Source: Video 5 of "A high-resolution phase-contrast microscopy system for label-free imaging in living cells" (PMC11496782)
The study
The authors adjust a commercial apodized phase-contrast (APC) microscope, a form of phase contrast designed to reduce halos around objects, and film unstained structures inside living cultured cells. They compare APC images with fluorescent organelle markers.

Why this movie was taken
It is part of the set matching APC images to known organelles. It shows an area of a living Vero cell (African green monkey kidney line) stably expressing ER-mAG1, a green fluorescent marker of the endoplasmic reticulum (ER). No treatment or infection is described for this cell. Three panels, left to right: APC (grey, transmitted 546 nm green light), ER-mAG1 (green, deconvolved epifluorescence), and merge. The APC and fluorescence images of each time point were taken 400–500 ms apart. Cells were kept at 37°C and 5% CO2. Images every 3 s for 3 min; the clock at upper left is minutes:seconds. Scale bar 20 µm.

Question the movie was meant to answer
Does the ER have a recognisable appearance in the APC images, and if so, where in the filmed area and over what time can it be followed?

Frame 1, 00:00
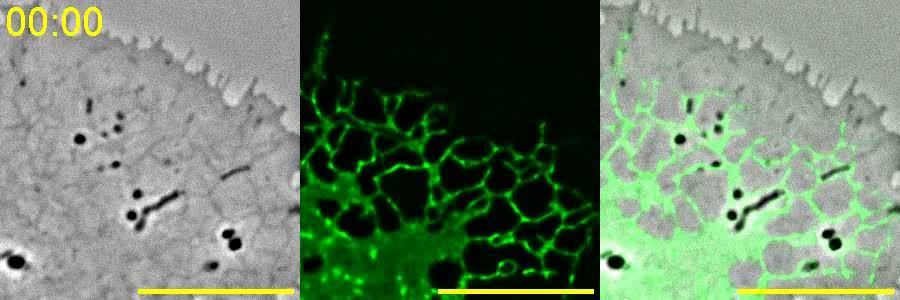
The endoplasmic reticulum (ER) here is one continuous membrane system in the thin edge of a Vero cell, flat enough for single tubules to be resolved. ER-mAG1 shows two forms of it: a broad, nearly continuous area deeper in the cell, probably sheets or a tubule mesh too dense to resolve, and outward from it a network of tubules joined at three-way junctions around ER-free cytoplasm, the largest meshes about 5–7 µm across. In other cells, reticulons and REEPs curve the tubules, atlastin fuses them into junctions, and microtubule motors or growing microtubule tips pull out new ones. Several tubules end freely toward the margin, so they may be growing, retracting or leaving focus; one frame cannot say.

The ER stops several micrometres short of most of the spiky cell edge, leaving a lamella with little detectable marker, although one strand at the side reaches farther out.

APC sees differences in refractive index and thickness, not a protein. The dark rods are probably mitochondria. The solid dark round bodies look more like the acidic organelles stained in the study's LTG movie than like its lipid droplets, so lysosomes or late endosomes are likelier. Fainter dark lines run along most of the ER-mAG1 tubules in the network (correlation about 0.6, near zero if one image is displaced), so ER tubules already have an APC counterpart. The dense area reads slightly darker than the meshes beside it, but APC gives it no internal structure that names it. The next test is whether these lines move with the marker.

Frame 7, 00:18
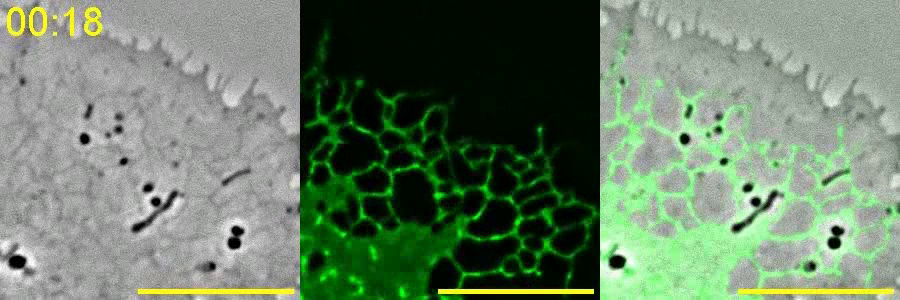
The ER is rewiring itself within seconds while keeping its overall reach. Beside the dense area, a tubule with an apparently free end at 00:03 spans its mesh by 00:06, splitting it in two. This fits tip growth followed by fusion, probably by atlastin, although part of the tubule could have risen into focus. Neighbouring junctions slide, so by 00:18 the cytoplasm there is enclosed in smaller polygons. Long oblique tubules farther out merge into the mesh by about 00:06, and a small ring is lost by 00:18. The largest mesh persists as its walls bend, and the outer ER boundary barely advances.

The two round bodies beside the long mitochondrion-like rod move along it, one by about 3.5 µm, while the rod straightens and then kinks; motors could be pulling them, but no track is visible.

APC passes the movement test for the network as a whole. Its faint dark lines match the ER-mAG1 network in every frame to 00:18 (correlation about 0.6), and by then they fit the new arrangement far better than the old one. They are therefore mostly ER tubules rather than fixed texture. The short tubule that splits the mesh is too faint in APC to be picked out alone at 00:06.

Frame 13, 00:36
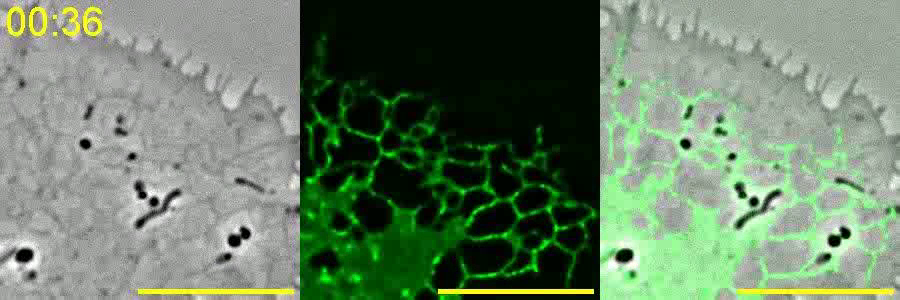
The ER network simplifies beside the dense area as small meshes close and their tubules merge into shared walls. One polygon there shrinks to a narrow triangle by 00:27 and is gone by 00:36, and small rings in a mesh nearer the side margin collapse by 00:30. This fits junctions sliding together under membrane tension, shortening the tubules between them; a model of the ER as a tension-driven network that shrinks while new tubules are added predicts such losses [PMC11494354]. The dense ER also pushes a peak into the base of the largest mesh, and the outer boundary of the network still hardly moves.

A round body leaves the dense area after 00:24 and seems to reach the long mitochondrion-like rod by 00:36, covering roughly 18 µm at about 1.5 µm/s with a slowdown around 00:33. That speed and directness suggest a motor on a microtubule, probably kinesin if plus ends face the margin. A bright ER tip lies near its path at 00:30–00:33; hitchhiking is possible but unproven.

APC lines still follow the ER-mAG1 network across the periphery, not only near the short inner rod, and have shifted with it since 00:18. The match is slightly weaker than at first, so the overall rearrangement can be followed better than any one closing mesh.

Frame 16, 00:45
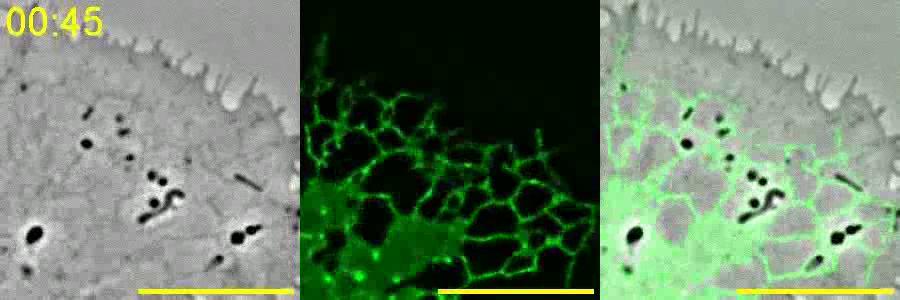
The ER network and the dense ER are remodelling their shared boundary. The junction on the inner side of the largest mesh gives way between 00:39 and 00:42. By 00:45 one long, nearly straight tubule runs obliquely from the dense area along that side, so the mesh opens inward. Below it, two small inner meshes are replaced by one rounded mesh, while ER-mAG1 fills the space beside it. Junction sliding under membrane tension, with tubules widening or packing together, could explain this; sheet growth and dense tubules cannot be told apart. The outer boundary still barely moves.

The large dark body inside the dense area, probably a lysosome or late endosome, jumps nearly 3 µm toward the margin between 00:39 and 00:42, then slows. The ER parts ahead of it at once, but the gap it left has only begun to refill at 00:45, so the ER-free space is stretched out behind it. Membrane therefore seems to yield to cargo faster than it flows back. Two bodies beside the long rod separate, advance outward, then slip back slightly, as with intermittent motor transport.

APC shows a dark line along the outer wall of the new rounded mesh at 00:45. It does not separate the long oblique tubule, part of which lies close to an organelle's bright surround.

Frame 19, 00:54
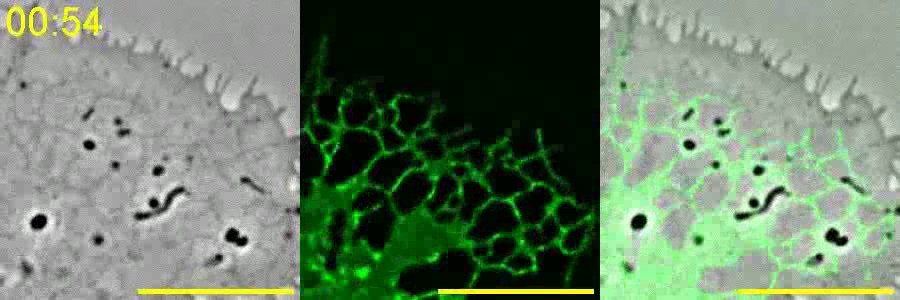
The ER subdivides its largest mesh between 00:45 and 00:48, when a tubule appears across it, joining the outer knot of tubules to the wall of the rounded inner mesh. The new link is beaded at first, then bright and continuous through 00:54, as expected after a stable fusion. It is roughly 5 µm long; if it grew in one 3 s interval, motor-driven sliding along a microtubule, the main form of ER tubule extension in cultured cells [PMC7090928], fits better than riding a growing microtubule tip, usually several-fold slower. A tubule entering focus remains possible. A bright spot in the rounded mesh at 00:51 precedes a partial strand by 00:54, perhaps a second tubule forming.

One round body leaves the long rod after 00:48 and runs about 10 µm inward across the dense ER at 1.5–2 µm/s, probably by dynein. The larger body creeps outward, while the ER-free gap around it lengthens into a slit whose inner end is filled by ER-mAG1 again by 00:54.

APC does not distinguish the new tubule when it first appears at 00:48, but by 00:51 a dark line lies along it that was absent before. By 00:54 an organelle overlaps part of it, so the APC match is less clean.

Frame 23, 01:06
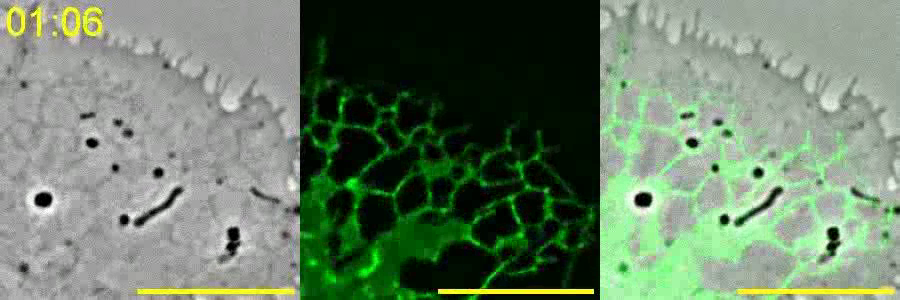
The ER takes down part of its network beside the long mitochondrion-like rod. The small ring and connecting strands there persist at 01:00, but by 01:03 they are largely gone, leaving wider, simpler meshes. Ring collapse fits junctions sliding together. Strand loss could instead be retraction, or tubules leaving focus. Nearer the side margin, the compact polygons around the paired dark bodies give way by 01:06 to more oblique, partly open tubules. The outer ER boundary still barely moves.

The large dark body moves another 3 µm outward in steps, then pauses after 01:03. ER-mAG1 fills in behind it as the slit narrows, further support for membrane yielding around cargo.

The round body on the long rod slips to its inner end, then jumps about 3 µm beyond between 01:03 and 01:06, just as the rod straightens. Motor pulling or released elastic strain could explain this.

APC lines keep matching the polygons nearer the side margin while these change (correlation 0.5–0.6), so that remodelling is recorded without the label. The lost ring lay in the bright surround of the long rod, where APC cannot show tubules reliably.

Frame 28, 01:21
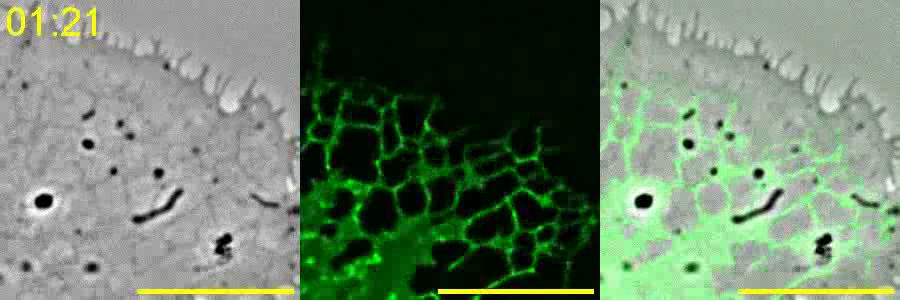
The ER enlarges its largest mesh at a neighbour's expense by moving a junction. At 01:06 an oblique tubule is anchored at a bright knot on the dense area. By 01:09 its base has shifted toward the adjoining row of meshes, at 01:12 its attachment looks interrupted, and by 01:15 a short tubule joins it to the row about 4 µm from the knot. It holds through 01:21, leaving a squarer large mesh. Junction sliding under membrane tension, or detachment and refusion, could explain this. Near the side margin, compact polygons re-form by 01:12, so their earlier opening was temporary.

The round body past the long rod apparently runs another 7–8 µm inward by 01:09, about 2.5 µm/s, favouring motor transport over elastic recoil. It then shuttles back and forth by 2–4 µm, as when dynein and kinesin alternate. The large body stays paused while ER-mAG1 closes in around it.

APC records the junction's new position: a dark line appears along the short connecting tubule at 01:15, having been absent at 01:09 and 01:12, and remains at 01:18. The wall's outer part runs through the bright surround of a round body, where APC does not show it.

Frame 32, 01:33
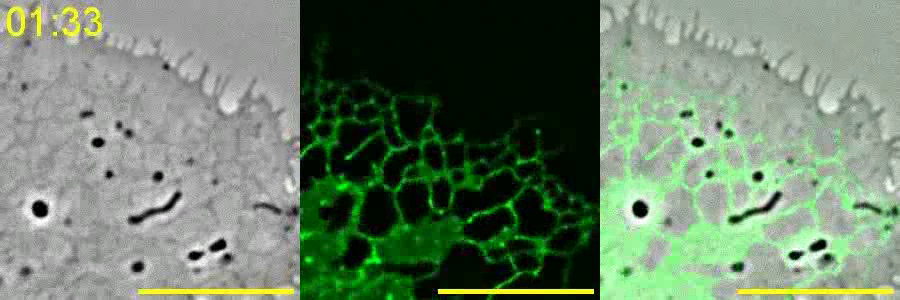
The ER's largest mesh loses the wall that had held since 01:15. At 01:30 this tubule narrows to a bright knot near its base. By 01:33 its middle stretch is gone, a stub remains below, and a tubule about 5–6 µm long projects into the mesh with a free end. The simplest reading is that the wall detached and swung inward as tension was released, but retraction with a new tubule sprouting, or one rising into focus, is also possible.

Beside the long rod, the dense ER withdraws from a rounded mesh. From 01:24 a U-shaped tubule closes the mesh's inner side, with ER-free cytoplasm widening beneath it, suggesting that a sheet edge or dense tubules resolved into one tubule.

The clustered bodies near the side margin separate by 01:24, then hold. The body that had been shuttling in the dense area pauses from 01:21 to 01:30, then apparently runs back about 6 µm by 01:33, about 2 µm/s and probably motor-driven. An ER-free slit now lies along its path, perhaps membrane it displaced.

APC shows this cargo clearly and also the loose tubule: at 01:33 a faint dark line lies along it where there was none at 01:27.

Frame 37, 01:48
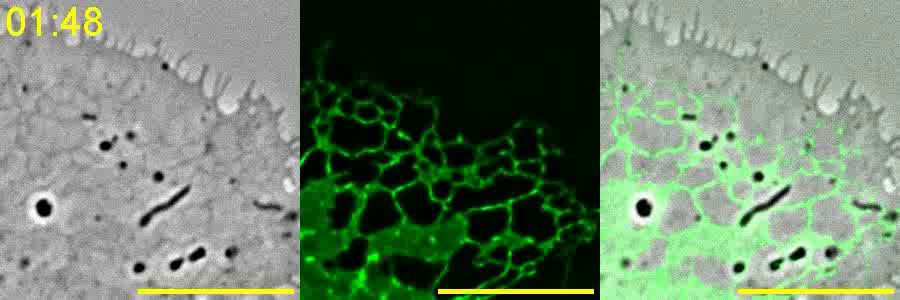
The ER repairs its largest mesh by giving the loose tubule a new partner. From 01:33 to 01:39 its free end swings and extends to the opposite wall, where it appears to join; the link persists through 01:48, closing off a smaller outer mesh. That fits tip capture and membrane fusion, probably by atlastin, though fusion itself is not resolved.

Beside the long rod, the U-shaped tubule narrows to a V by 01:45, and by 01:48 it has become a small ring on a single stalk to the dense ER. Its two arms probably zipped together as a junction slid outward under membrane tension. The slit within the dense ER opens into a rounded gap several micrometres wide, so the membrane did not simply refill it, as it did behind the large body. The cargo that ran through is parked at the gap's outward end, which may help hold it open.

The paired bodies near the side move inward about 2.5 µm, mostly after 01:45, leaving their neighbour, probably by motor transport.

APC shows these bodies clearly and, more faintly, the reattachment itself: a dark line follows the tubule to each new position at 01:36, 01:39 and 01:42. This is one of the clearest single-tubule matches so far.

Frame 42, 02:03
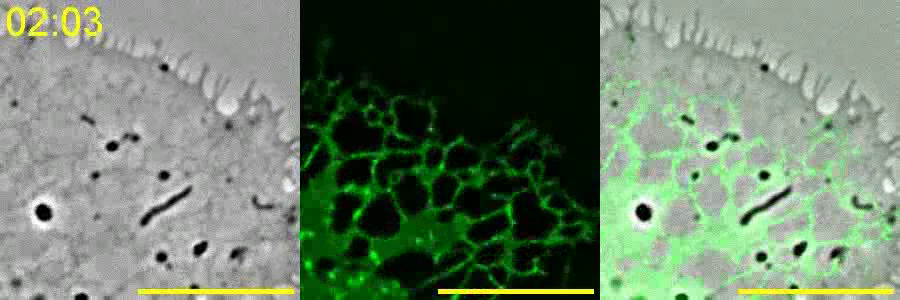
The ER adds a cross-link beside the dense area, then shifts a neighbouring wall. A short tubule with a curled free end at 01:51 reaches toward the wall opposite at 01:54 and appears joined by 01:57. This bright link, roughly 3 µm long, persists through 02:03, fitting another tip capture and fusion. Between 02:00 and 02:03 the oblique wall next to it moves outward, so the small mesh against the dense ER enlarges while its rounded neighbour flattens; junction sliding or detachment and refusion could do this.

The small ring near the long rod widens into an oval, and its stalk disappears as the dense ER edge moves outward, so the zipping seen at 01:48 was partly reversible.

One round body moves about 3.5 µm outward to meet the pair by 01:57. The pair's inner member then appears to pass it and leave inward, possibly covering another 8 µm by 02:03. Such opposing traffic fits kinesin and dynein, though identities are uncertain during the close encounter.

APC follows the new link as well as the bodies: a dark line appears along it at 01:57 and stays through 02:03, as expected of a stable tubule.

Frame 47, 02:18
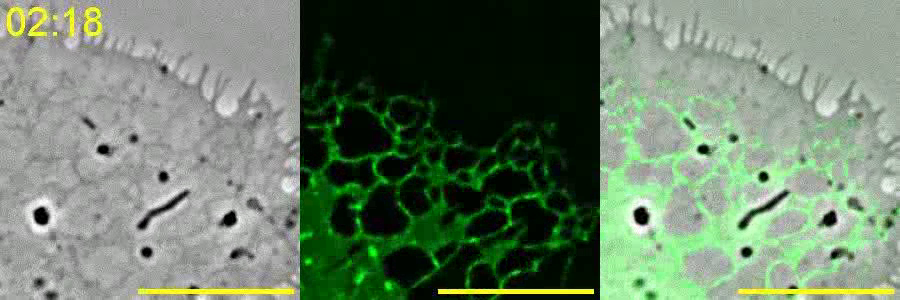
The ER shifts space between adjoining meshes beside the dense area, above the long mitochondrion-like rod. From 02:09 to 02:18 the left mesh is re-bounded by an oblique tubule and rounds up, while its neighbour narrows from about 4 µm to under 2 µm and the space beyond opens. This fits junctions sliding along the dense ER edge under membrane tension; the late narrowing could instead be a wall detaching and refusing. A small loop appears on a tubule nearer the side margin by 02:09 and persists.

A small round body runs inward, covering about 4 µm between 02:09 and 02:12, and reaches the large dark body by 02:15. It is no longer separate by 02:18, so it may have docked, fused or simply overlapped. Another body moves outward about 5 µm by 02:09, then stops abruptly, as when a motor detaches or cargo is tethered.

APC now shows the network well here: dark lines mark the oblique tubule at 02:12–02:15 and the wall farther inward, with pale ER-free meshes between them. A round body had lain on part of that path until 02:09, so the earlier darkness there was cargo, not ER. The thin wall between the two lower meshes stays near the noise.

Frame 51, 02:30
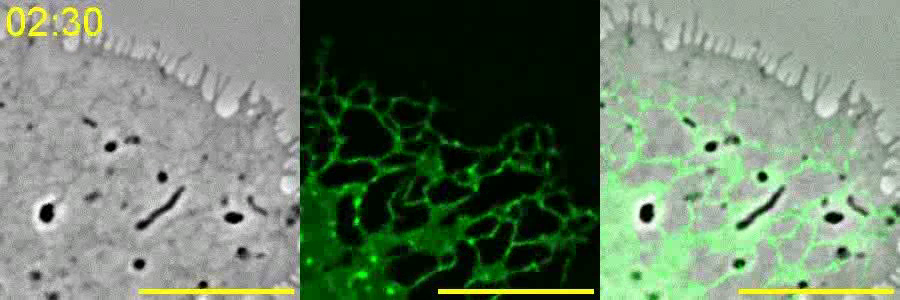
The ER breaks the wall between the two adjoining meshes above the long mitochondrion-like rod, apparently as organelles pass through. The wall dims at its lower end by 02:24; by 02:27 it is replaced by thin, nearly parallel strands and a short side branch, some with apparent free ends through 02:30. In APC, a short dark body already lies along the upper part of this wall at 02:24, while a second, faint and elongated, lies in the dense area. By 02:27 the second is no longer there, and two dark bodies lie nearly end to end beside the strands. If the elongated one, perhaps a small mitochondrion, made that trip, it covered about 7 µm at over 2 µm/s, as expected for microtubule motors; by 02:30 the two look like one object that has barely advanced. Cargo may have torn or dragged the membrane, or tubules may have hitchhiked on it. With one body touching the wall as it dims, the link is closer than a late arrival would suggest, but spontaneous detachment remains possible.

Above the long rod, the dense ER extends a tubule, about 4 µm long at 02:27, which approaches or joins the opposite knot by 02:30. Farther outward, small meshes close into a broader ER patch.

APC reveals the likely disturbance and still traces the stouter walls around it, but not the thin strands.

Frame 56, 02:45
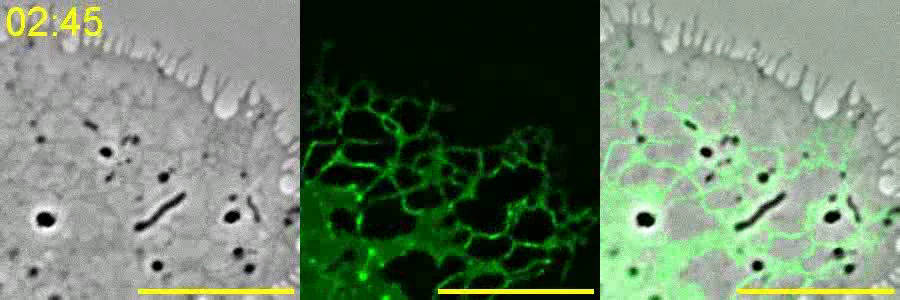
The ER closes the broken wall and rebuilds the area as a finer mesh. The loose strands draw together by 02:33 into a rounded mesh on the dense ER, which shrinks by 02:36. A straight tubule then stands there at 02:39, and by 02:42–02:45 an oblique tubule crosses the space, partitioning it anew. Free ends being captured and fused, followed by junction sliding, would explain this. The broader ER patch just outward opens into several small polygons, so its earlier closure was temporary.

In APC, the elongated body has left the broken wall by 02:33 and appears to join the cluster around the round bodies, about 5 µm outward. Some of the patch's new ER-free gaps roughly match small bodies there, suggesting that organelles help part the membrane.

A tubule sprouts into a large outer mesh at 02:36 and keeps lengthening, its tip advancing about 2.5 µm by 02:45, or roughly 0.3 µm/s and slowing. That pace suits riding a growing microtubule tip better than the fast links seen earlier, though slow motor pulling is possible. A dark body lies near its bent base by 02:42, not at its tip, so it does not lead the growth.

APC shows a dark line along this sprout at 02:39–02:42 and along the straight tubule at 02:39; the oblique tubule is only marginal.

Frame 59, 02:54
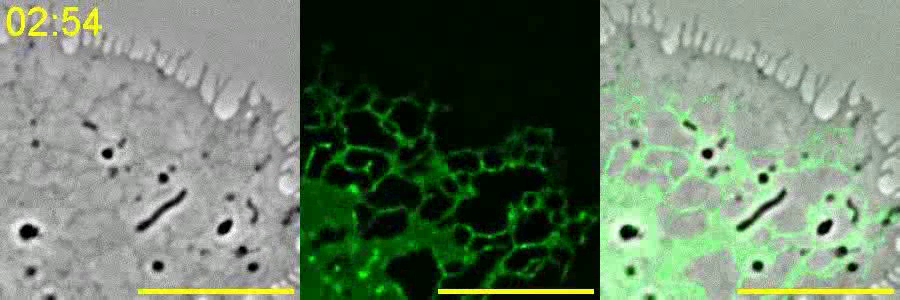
The ER divides and re-bounds the mesh beside the large dark body as cargo crosses it. In APC, a small body leaves the cluster around the round body after 02:45, and an elongated body lies in this mesh at 02:48. If they are one object, it ran about 6 µm inward in 3 s, about 2 µm/s, probably carried by dynein. At 02:48 an ER tubule reaches into the mesh with its free end against that body, and by 02:51 the tubule spans the space; it holds through 02:54. The tip may have hitchhiked on the cargo, but motor-driven sliding along the same track, or a wall shifting by itself, would look similar.

The elongated body is no longer distinct after 02:48. A fainter dark streak stays beside the inner end of the new wall, and by 02:51 a much smaller lobe touches the large body, so whether the cargo stayed, faded from focus or docked is open. With the lobe attached, the large body reverses, moving about 3 µm inward by 02:54. The ER closes the gap it leaves, again suggesting membrane that yields and refills. The round body below the long rod moves inward about 2.5 µm and returns, as with opposing motors.

Farther outward, the fine polygons coarsen into a patch again. APC shows the cargo well and the new wall only marginally.

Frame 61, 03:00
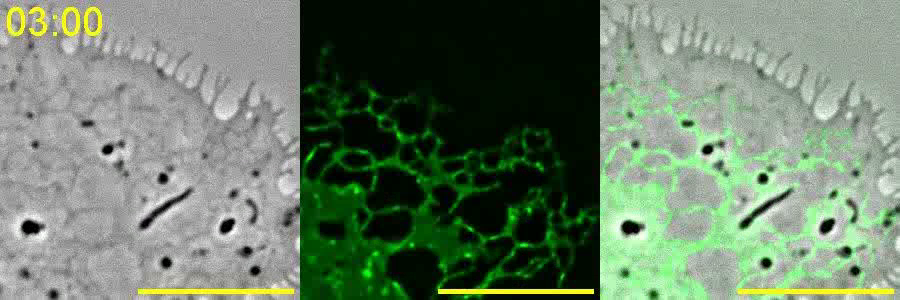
The ER again loosens the broad patch around the round body and its cluster, while the mesh just inward expands. At 02:57 the patch is perforated, with one gap roughly matching the round body. By 03:00 slimmer strands remain, and a smooth curved tubule bounds a rounded mesh about 7 by 5 µm. Its rounding fits junctions sliding until membrane tension is balanced.

A tubule grows into the large outer mesh. A short spur already points into it at 02:57, and by 03:00 it is about 5 µm long, its tip having advanced about 2.3 µm (0.8 µm/s) to lie near the outer tip of the mitochondrion-like rod. Extension along a microtubule, by a motor or a growing tip, explains this more simply than a detached wall; proximity alone does not show organelle contact.

The large dark body stops its inward run, shifts about 1 µm and pauses as its ER-free gap becomes distinct again. APC shows a pale area matching the rounded mesh, a clear dark line along its lower wall and a fainter one along the curved tubule, so larger peripheral meshes remain recognisable to the end. The growing tubule lies in the bright surround of the rod, where APC cannot show it.

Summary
The ER acts as a self-repairing membrane network: its peripheral connections change within seconds while its overall reach stays nearly constant. A dense inner area, made of sheets or unresolved tubules, feeds polygonal tubules outward. A tubule apparently closed a mesh by 00:06, and small meshes collapsed by 00:36 and again by 01:03. A new link divided the largest mesh by 00:48. One of its walls broke by 01:33, and the loose tubule appeared to rejoin elsewhere by 01:39. Another wall broke by 02:27, and its space was partitioned again by 02:45. From other work, atlastin fusion, membrane tension balanced by new tubules [PMC11494354] and microtubule transport [PMC7090928] would explain this, but no microtubules or fusion events were resolved, and focus changes remain possible.

Meanwhile round bodies, probably lysosomes or late endosomes in part, and a possible small mitochondrion ran at about 1.5–2.5 µm/s, paused and reversed, as expected of motor-driven cargo. The ER parted at once around the large body but took about 10 s to refill behind it, and one slit widened into a gap between 01:33 and 01:48.

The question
Yes, for the peripheral network. ER tubules appear in APC as faint dark lines around paler ER-free meshes, throughout the network and in every frame from 00:00 to 03:00. The match between APC lines and ER-mAG1 (correlation 0.5–0.65) disappears when one image is displaced, and falls to below 0.1 against marker images 30 s apart, so the lines move with the ER. About 77% of tubule length lies within 0.26 µm of an APC line, against 29% by chance. Some single rearrangements could be followed without much ambiguity: the loose tubule at 01:33–01:42, the moved junction at 01:15, the link at 01:57–02:03 and the sprout at 02:39–02:42.

The limits are real. About a third of the APC lines in the network have no ER beside them, so the marker is still needed to identify one line with confidence. Thin or brief tubules (00:06, 00:48, 02:27) and those in the bright surround of organelles are lost, and compression may add to this. The dense ER is slightly darker than adjoining meshes, so its edge is readable, but APC does not tell sheets from packed tubules. In another apodized phase-contrast study, peripheral structures likewise partly matched ER markers while ER near the nucleus was hard to detect [PMC12914761].

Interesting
1. The cell margin withdraws about 1.5–2.5 µm between 00:00 and 03:00, steadily along the visible edge, leaving longer spikes while the outer ER moves much less. The spikes may be retraction fibres, and the ER may be anchored independently of the edge. I am confident of the withdrawal, less of its meaning. Image actin, adhesions and microtubules together, then inhibit myosin II.

2. Passing organelles may reshape ER walls. A dark body already touched the failing wall when it dimmed at 02:24, and at 02:48 a tubule's free end lay against a moving body just before it spanned the mesh. Both links are tentative, with so few cases. Label mitochondria, lysosomes and ER, image faster, and test whether breaks and new links follow cargo more often than chance, with and without motor inhibition.

3. An outer ER patch repeatedly closed and opened: closed at 02:30, polygonal by 02:45, coarser by 02:54, perforated at 02:57. Some gaps matched organelles. It may be a dense tubule cluster or a perforated sheet. The cycling is fairly clear, the structure is not. Super-resolution or correlative electron microscopy could distinguish them.

